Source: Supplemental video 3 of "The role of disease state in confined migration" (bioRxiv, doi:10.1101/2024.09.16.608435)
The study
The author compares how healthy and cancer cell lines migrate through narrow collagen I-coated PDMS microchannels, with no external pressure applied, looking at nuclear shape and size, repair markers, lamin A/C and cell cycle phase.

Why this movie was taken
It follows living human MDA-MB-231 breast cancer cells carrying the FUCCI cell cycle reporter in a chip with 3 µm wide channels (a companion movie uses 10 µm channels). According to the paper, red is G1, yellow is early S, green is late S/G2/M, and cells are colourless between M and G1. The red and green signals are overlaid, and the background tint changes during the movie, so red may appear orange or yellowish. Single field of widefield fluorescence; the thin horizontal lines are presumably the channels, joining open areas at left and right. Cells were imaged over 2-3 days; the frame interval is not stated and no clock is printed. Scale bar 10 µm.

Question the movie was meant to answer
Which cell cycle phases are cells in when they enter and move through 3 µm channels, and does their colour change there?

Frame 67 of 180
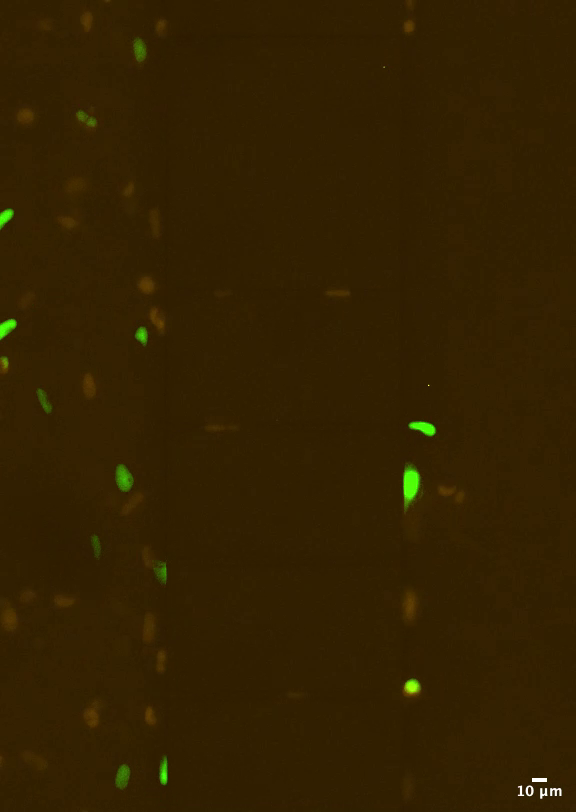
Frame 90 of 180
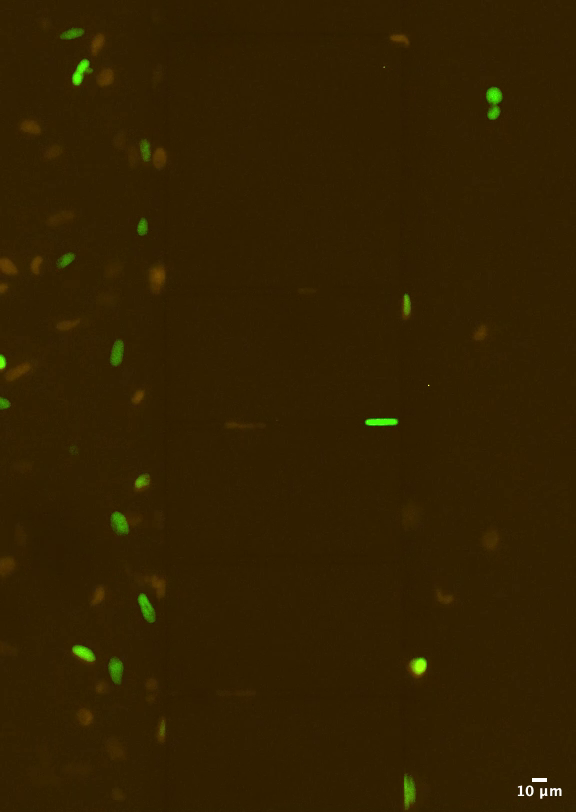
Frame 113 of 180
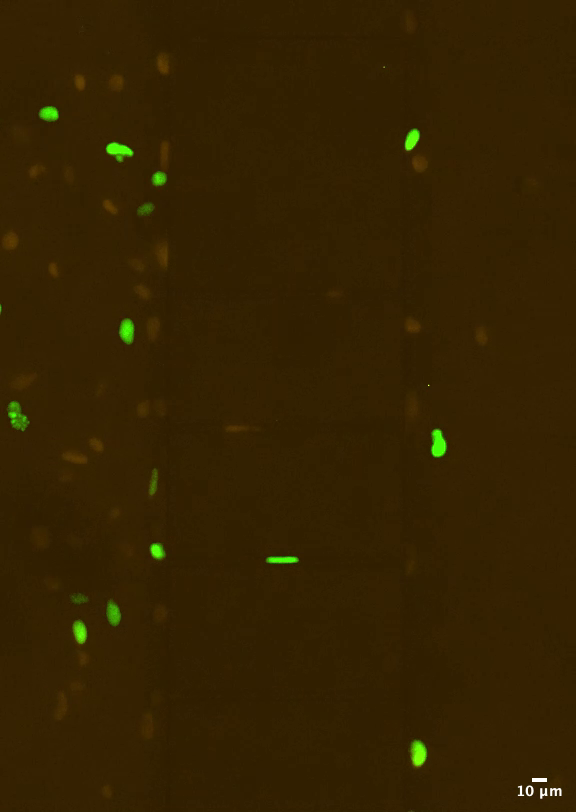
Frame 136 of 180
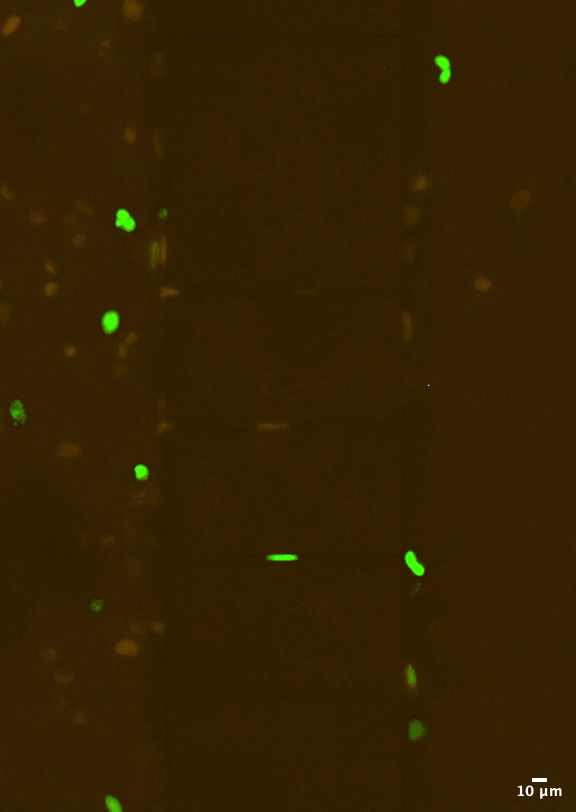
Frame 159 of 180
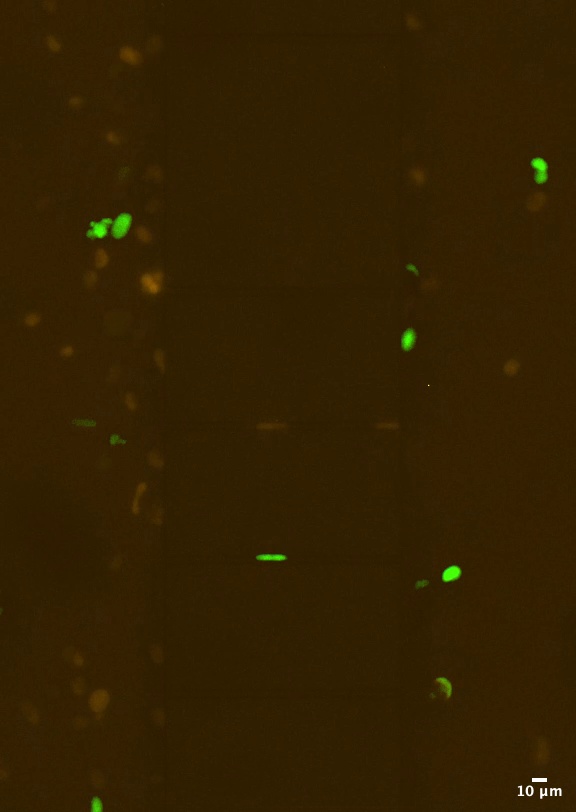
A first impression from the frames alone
Two nuclei far apart in one 3 µm channel seem to inhibit each other's advance. The G1 or early S nucleus advances until about frame 72, then stops and slips back while a late S/G2/M cell occupies the exit half. That cell also reverses and leaves by 108. The resident then advances again by roughly 20 µm or more (108-136). It is stalled or slipping back when a second sparse-side cell sits inside the exit (154-179), although this second stall began before that entry. The nuclei remain tens of µm apart. Leading processes could touch unseen. Alternatively, two cells plugging a narrow channel could trap fluid and sense each other by pressure; confined cancer cells are known to respond to hydraulic resistance. This is a guess from one full episode and one partial one.

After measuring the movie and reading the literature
Two cells in one channel move together
In two head-on meetings inside channels too narrow to pass in, one cancer cell gave way and both nuclei then moved the same way at a nearly fixed distance; whether the cells touched is unknown, and turning back was not significantly more frequent in shared channels.

Do two cancer cells that cannot pass in a 3 µm channel hold each other back? The most direct test available does not establish it. Counting turning points in all tracked nuclei, turning was somewhat commoner when a channel was shared (6.6 against 3.8 per 100 nucleus-frames), but not significantly at any of three thresholds (p = 0.20-0.49). Contact itself cannot be tested here, because only nuclei are labelled.

The reported encounter is real. In channel 3 a red nucleus advances to frame 74, retreats 25 µm by 83 as a green nucleus enters from the other end (71-73), and regains 25 µm by 136, after the green cell has left. The reported second stall is not evidence: it began before the newcomer arrived, and a lone nucleus in channel 4 slips back at the same rate.

What stands out instead is joint movement. In channel 3 the two nuclei travel together 86-89 µm apart for frames 76-87. In channel 2, a meeting the first reader missed, the entrant backs out and the resident follows at 55.7 ± 2.4 µm over 45 µm of travel. Over nine-step windows their spacing varied by 1.3 and 1.8 µm; the best of 18 concurrent pairs from different channels varied by 4.4 µm, and at most 0.4% of time-shifted pairs did as well. Against this, the other two shared-channel pairs that moved enough to test kept no fixed spacing, and the channel 2 resident turned back before the entrant's nucleus was inside.

Newcomers often left occupied channels: 8 of 11 backed out, against 2 of 8 in apparently empty ones (p = 0.07). Restricting to left-side entries gives 6 of 8 against 0 of 6, but that cut was chosen afterwards, the count was unblinded and entries share residents.

Nuclei this far apart could still belong to touching cells. In the author's still one cell spans about 105 µm of channel (my reading), and early in the movie a process reaches in from outside toward a cell. No process was detected between the channel 3 nuclei, though the display was insensitive. Contact or blocking followed by chaining is therefore the simplest account, inferred and not shown. Fluid coupling is possible, but spacing is later lost.

The paper reports cell-cycle colours, not encounters. Reversal and chaining on one-dimensional tracks are known, and two likely closer papers could not be opened. What remains is two examples, from one field of one movie, without a clock.

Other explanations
1. Independent spontaneous turning that coincides, about 25%. FOR: turning rates do not differ significantly; yellow nucleus in channel 3 turns at frame 16 with no visible partner; unrelated pairs reach r = 0.90. AGAINST: the two fixed-spacing runs fall in the lowest 0.1-0.4% of time-shifted pairs, though only 2 episodes.
2. Hydraulic coupling through trapped fluid, about 10%. FOR: fixed spacing during joint movement; tightly confined MDA-MB-231 cells can reverse under imposed fluid force. AGAINST: spacing is lost afterwards (ch3 88 to 111 µm over 89-103) and was not held before (ch2 100 to 51 µm over 66-71); seal unknown; contact would suffice. Pressure was not measured.
3. Drift, duplicated frames or scaling, under 5% for the 25 µm reversals. Drift or late decline is likely for the late slip, shared with the lone channel 4 nucleus.
4. Dim or colourless cells in channels counted as empty: cannot be excluded and would distort tallies and rates.

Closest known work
Nearest opened: PMC5161303, a model of collisions on 1D stripes with outcomes reversal, sticking, walk-past and chaining. Same: one cell repolarises and the pair moves as a chain. Differs: open stripes, simulated. Left as new: 2 examples in closed 3 µm channels with nuclei 55 and 87 µm apart.
PMC11495937 (opened): tightly confined cells reverse under applied fluid force; no second cell as the cause.
PMC10695941 (opened): lattice theory of contact inhibition in 1D.
PMC3773336 (abstract only): 1D collision assay.
Could not be opened: PMC4391292 (Lin et al.) and PMC4850354 (Milano et al.), which by title are likely nearer experimental precedents, so novelty beyond them is unknown.

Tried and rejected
Higher turning rate in shared channels: not significant at any of three thresholds (a first attempt, a check, failed on a syntax error). Second inhibition episode (154-179): rejected by the lone channel 4 nucleus. Mutual stop: replaced by yield and joint movement. Velocity correlation as proof: rejected. Green process between channel 3 nuclei: none found, inconclusive. 10 µm movie as control: qualitative only. Rates per hour: no interval given.

